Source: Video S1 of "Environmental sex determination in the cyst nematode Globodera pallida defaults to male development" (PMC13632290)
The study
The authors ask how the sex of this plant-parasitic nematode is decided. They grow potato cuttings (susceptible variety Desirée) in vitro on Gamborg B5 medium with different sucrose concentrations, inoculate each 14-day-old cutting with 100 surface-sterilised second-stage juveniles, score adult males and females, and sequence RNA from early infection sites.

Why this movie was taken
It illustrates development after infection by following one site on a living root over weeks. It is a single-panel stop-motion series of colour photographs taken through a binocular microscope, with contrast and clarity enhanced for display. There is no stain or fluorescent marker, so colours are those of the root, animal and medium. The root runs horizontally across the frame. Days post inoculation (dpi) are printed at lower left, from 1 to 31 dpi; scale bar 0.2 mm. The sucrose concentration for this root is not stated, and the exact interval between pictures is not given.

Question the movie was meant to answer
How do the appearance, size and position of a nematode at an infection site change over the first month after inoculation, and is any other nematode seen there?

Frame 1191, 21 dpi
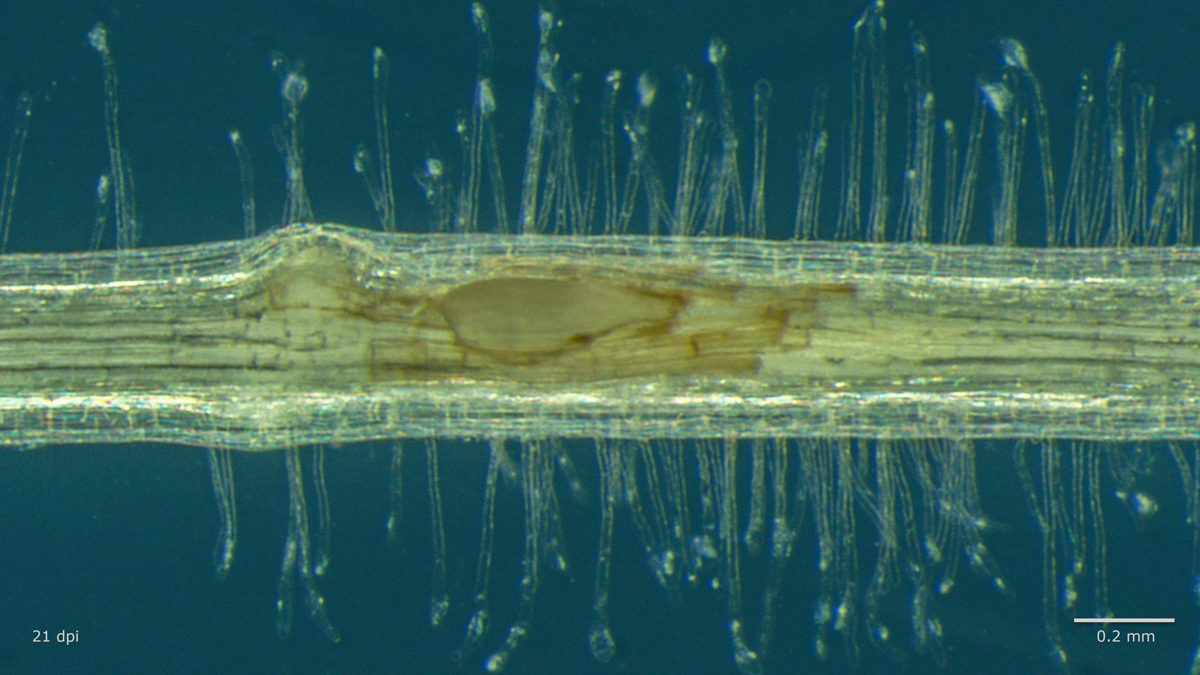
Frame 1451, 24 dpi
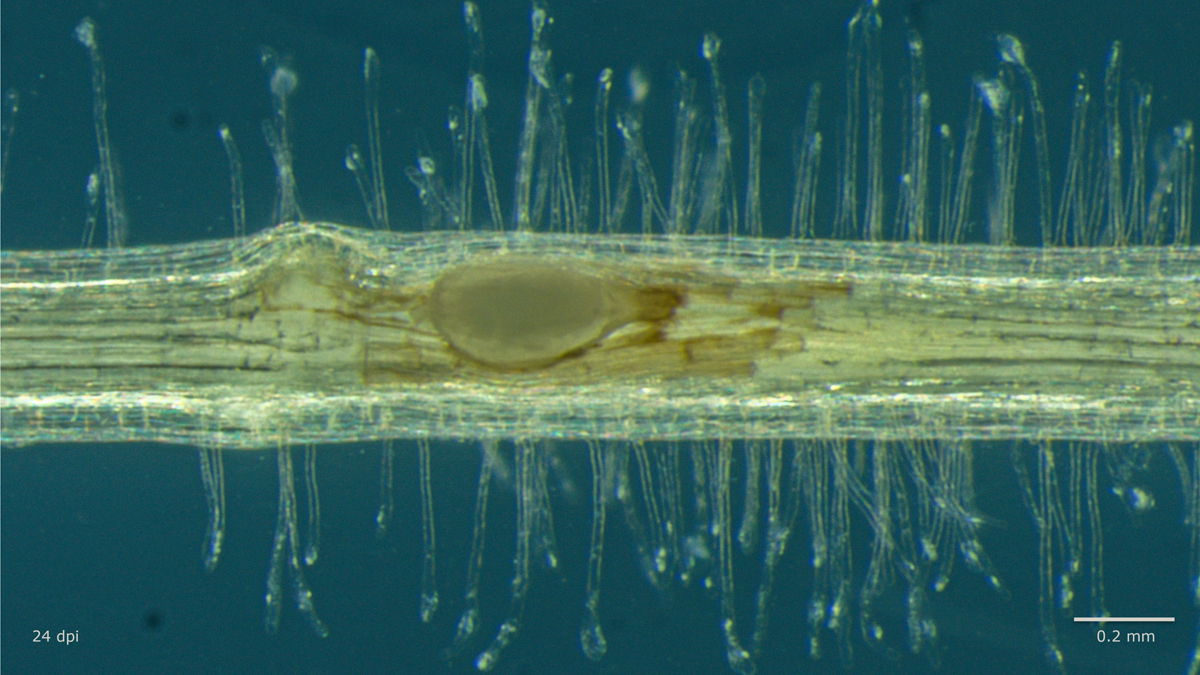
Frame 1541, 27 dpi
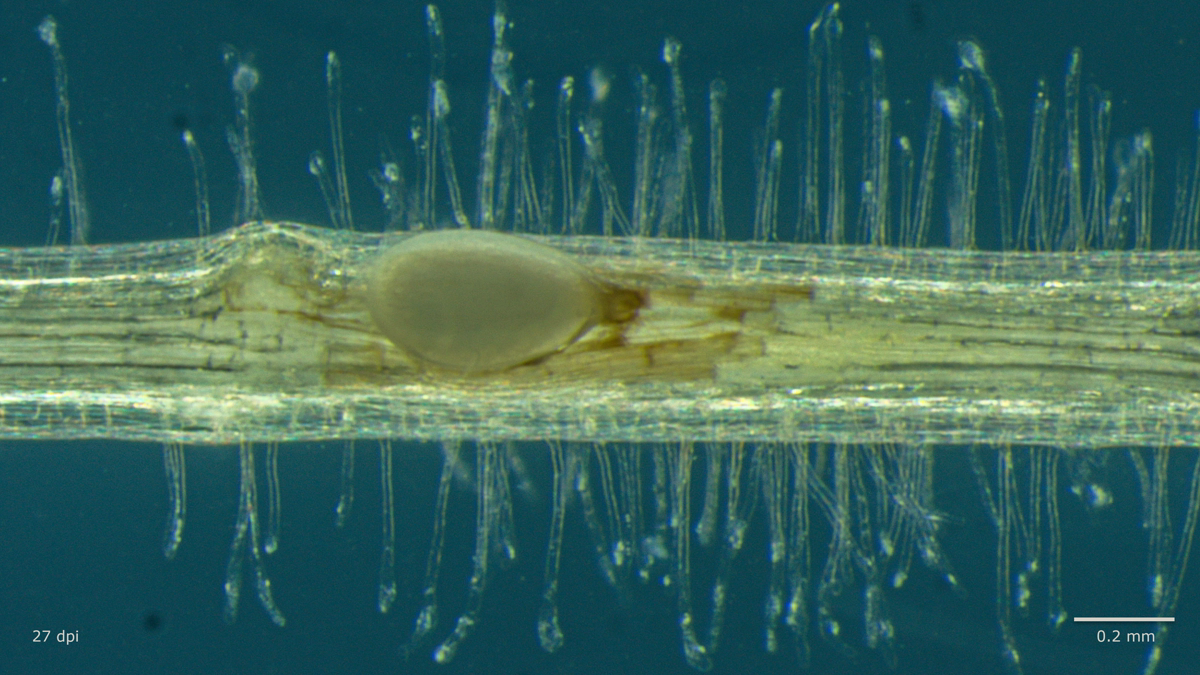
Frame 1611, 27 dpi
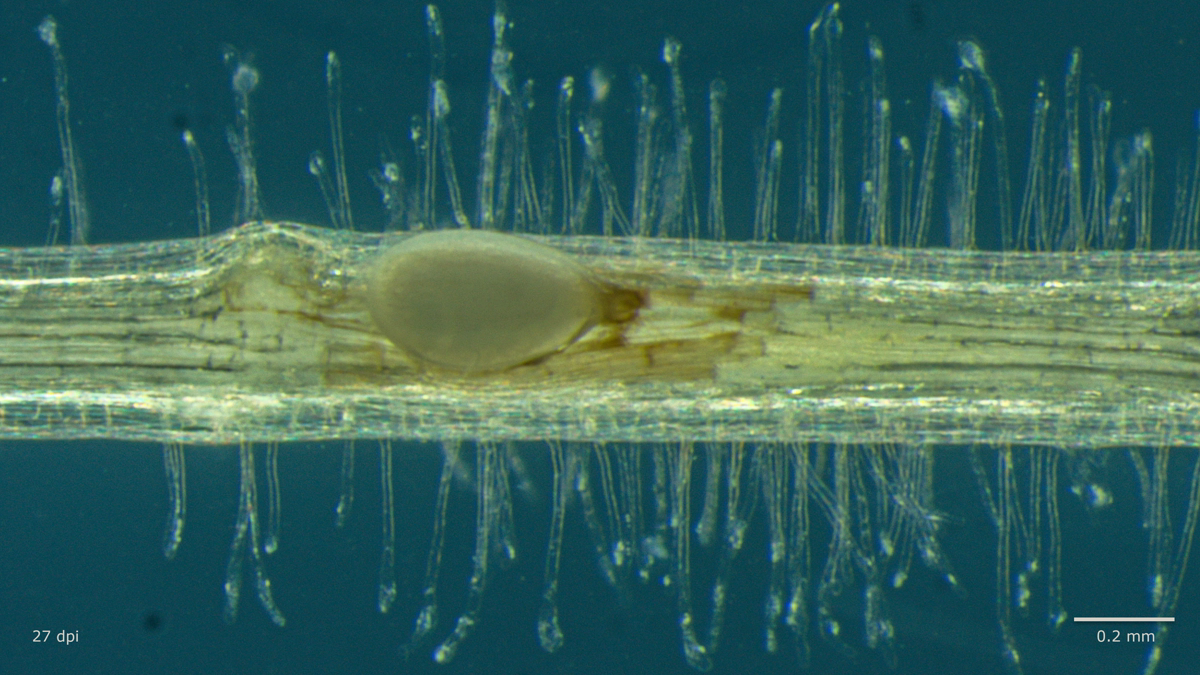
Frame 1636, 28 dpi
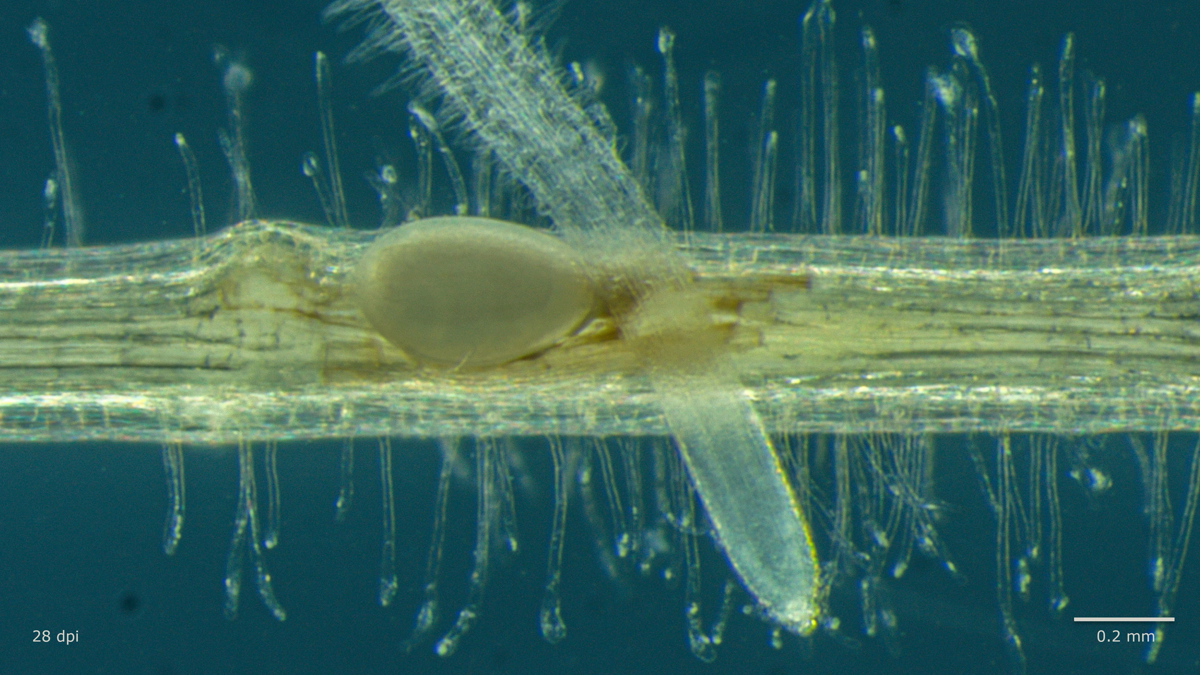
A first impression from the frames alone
Growth stops for about four days, then restarts in girth at a steady daily rate. Seen: width is about 0.15 mm at both 17 and 21 dpi, after a fast gain between 14 and 16 dpi, then about 0.17, 0.19 and 0.21 mm at 22, 23 and 24 dpi. No picture lies between 17 and 21 dpi, so the pause is known only from its ends. Established: nematodes moult between stages, and feeding may be interrupted at a moult. Inference: the pause could be a moult, a temporary shortage from the syncytium, or the stage at which male and female growth diverge, which would make it relevant to sex determination.

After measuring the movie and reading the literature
Female worm's widening slows, halts, then restarts
One potato cyst nematode (1 of 1 filmed) widened slowly from 17 to 20 days after inoculation, not measurably between the 20- and 21-day pictures, then by about 15-20 micrometres a day while one end withdrew from a brown-ended pocket, which fits a final moult that the film cannot show directly.

A potato cyst nematode female passes through three moults inside the root, then swells until she bursts the cortex (PMC8035638). The first reader saw one such animal stop widening for four days, from 17 to 21 dpi, and restart. The pixels support something narrower, in 1 of 1 animal.

The movie is 22 photographs, each held for many frames. One was missed: a 20 dpi picture at frames 1129-1161. Median width is 134 um at 17 dpi, 145 at 20, 143 at 21 and 167 at 22. Tracking both body margins gives 2.9 um/day from 17 to 20 dpi, 0.1 from 20 to 21, then 18.7 and 14.9 um/day. The result holds in two colour channels and three patch sizes: every estimate for 17-20 dpi is above zero, and every estimate for 20-21 dpi lies within about 1 um of zero, while root margins away from the animal drift by 1 um or less over those intervals. A landmark on the lower body margin agrees. So widening slows for several days and stands still only between the 20 and 21 dpi pictures, one interval whose hours are unknown. A steady restart is not shown, since that landmark slows again.

What follows is a change of form. Until 21 dpi the right end fills a tapered brown pocket. At 22 dpi a gap opens beside it; by 23-24 dpi an inner contour has withdrawn, leaving a pale sheath and brown plug; by 27 dpi that end is rounded. Outlined length falls from 474 to 374 um. This is seen. That the sheath is cast cuticle is not tested: plant wall could look the same, no stylet or feeding is visible, and most of the withdrawal comes after widening restarts.

The timing fits a final moult. G. pallida nematodes at 14 dpi were J4 females and were adult by 21 dpi before swelling (PMC4054857). I put the moult at about 70%. Food shortage, temperature and root confinement remain possible. Sexual divergence is too early to be the cause: the authors recognise females from 9 dpi.

The paper publishes the pictures, but I found no growth curve, pause or moult in what I read, nor in Figs S1 and S2; Fig. 1A could not be opened. Published G. pallida sizes are weekly means (PMC5655772). A pause at a nematode moult is ordinary biology. What is left is one animal's near-daily record, with little to say about sex determination.

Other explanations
1. Temporary shortage from the syncytium, or cooler conditions. 0.15. For: temperature, sucrose and syncytium size are not recorded; it could explain the slow 17-20 dpi phase. Against: it does not predict the change of form that follows. Not testable here.
2. Mechanical confinement by root tissue until it yields at 21-22 dpi. 0.1 as sole cause; may act with a moult. For: a neighbouring cell wall shifts about 3 px as widening restarts. Against: the body had displaced tissue quickly at 14-16 dpi.
3. Stage at which male and female growth diverge. Below 0.03. Against: the paper recognises female juveniles from 9 dpi and infers sex determination before then; sexual fate shows at the end of parasitic J2 (PMC4054857).
4. Imaging artefact. Below 0.05. Against: the 20 and 21 dpi pictures have different framing and the result holds across two channels, three patch sizes and 20 null columns. Flattening or rotation of a projected body is not excluded, and the pictures may be less than 24 h apart.

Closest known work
Nearest, PMC4054857 (opened): G. pallida stage transcriptomes. Same: species, J4 females at 14 dpi, adults by 21 dpi, later spherical swelling. Differs: pooled animals, no single-animal growth record in passages read. Left as new: daily width of one living female, with about zero change between its 20 and 21 dpi pictures.
PMC5655772 (opened): projected areas of 2,398 G. pallida females at 3-9 weeks with smooth Gompertz fits; weekly means after emergence, cannot resolve a pause.
PMC8035638 (opened): review, female swollen at adulthood; no growth rates in passages read.
PMC8039988 (opened): G. rostochiensis in Desiree, J4 from 18-23 days, females from 23 days; no growth.
PMC12931903 (opened): live imaging of single H. schachtii to 140 h with moulting; about the feeding site.
PMC7370751 (opened): C. elegans moults include lethargus without feeding, cuticle shed at its end; no girth pause in passages read.
PMC9674971 (not opened, search abstract): C. elegans larval growth in cuticle mutants.
Unread lead from memory: older H. schachtii work by Wyss and colleagues on growth and feeding through moults, which may already describe such pauses.

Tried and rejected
Four-day full stop: rejected; a 20 dpi picture exists and width rose about 8-10 um over 17-20 dpi. Sex divergence: rejected on timing. Duplicate picture at 20/21 dpi: rejected, framing differs. Steady restart: not shown; the lower-margin landmark slows 5.8, 3.7, 2.5 px/day. Margin tracking at 23-24 dpi: failed, gave -4.8 px against visible swelling, not used. Null offset of about -1.3 px at 16-17 dpi weakens that rate. Brown index along the axis: too flat to use. A flat lower-margin landmark at 6-14 dpi could hint at an earlier slow phase, but the animal's outline is unclear then, so nothing is claimed.

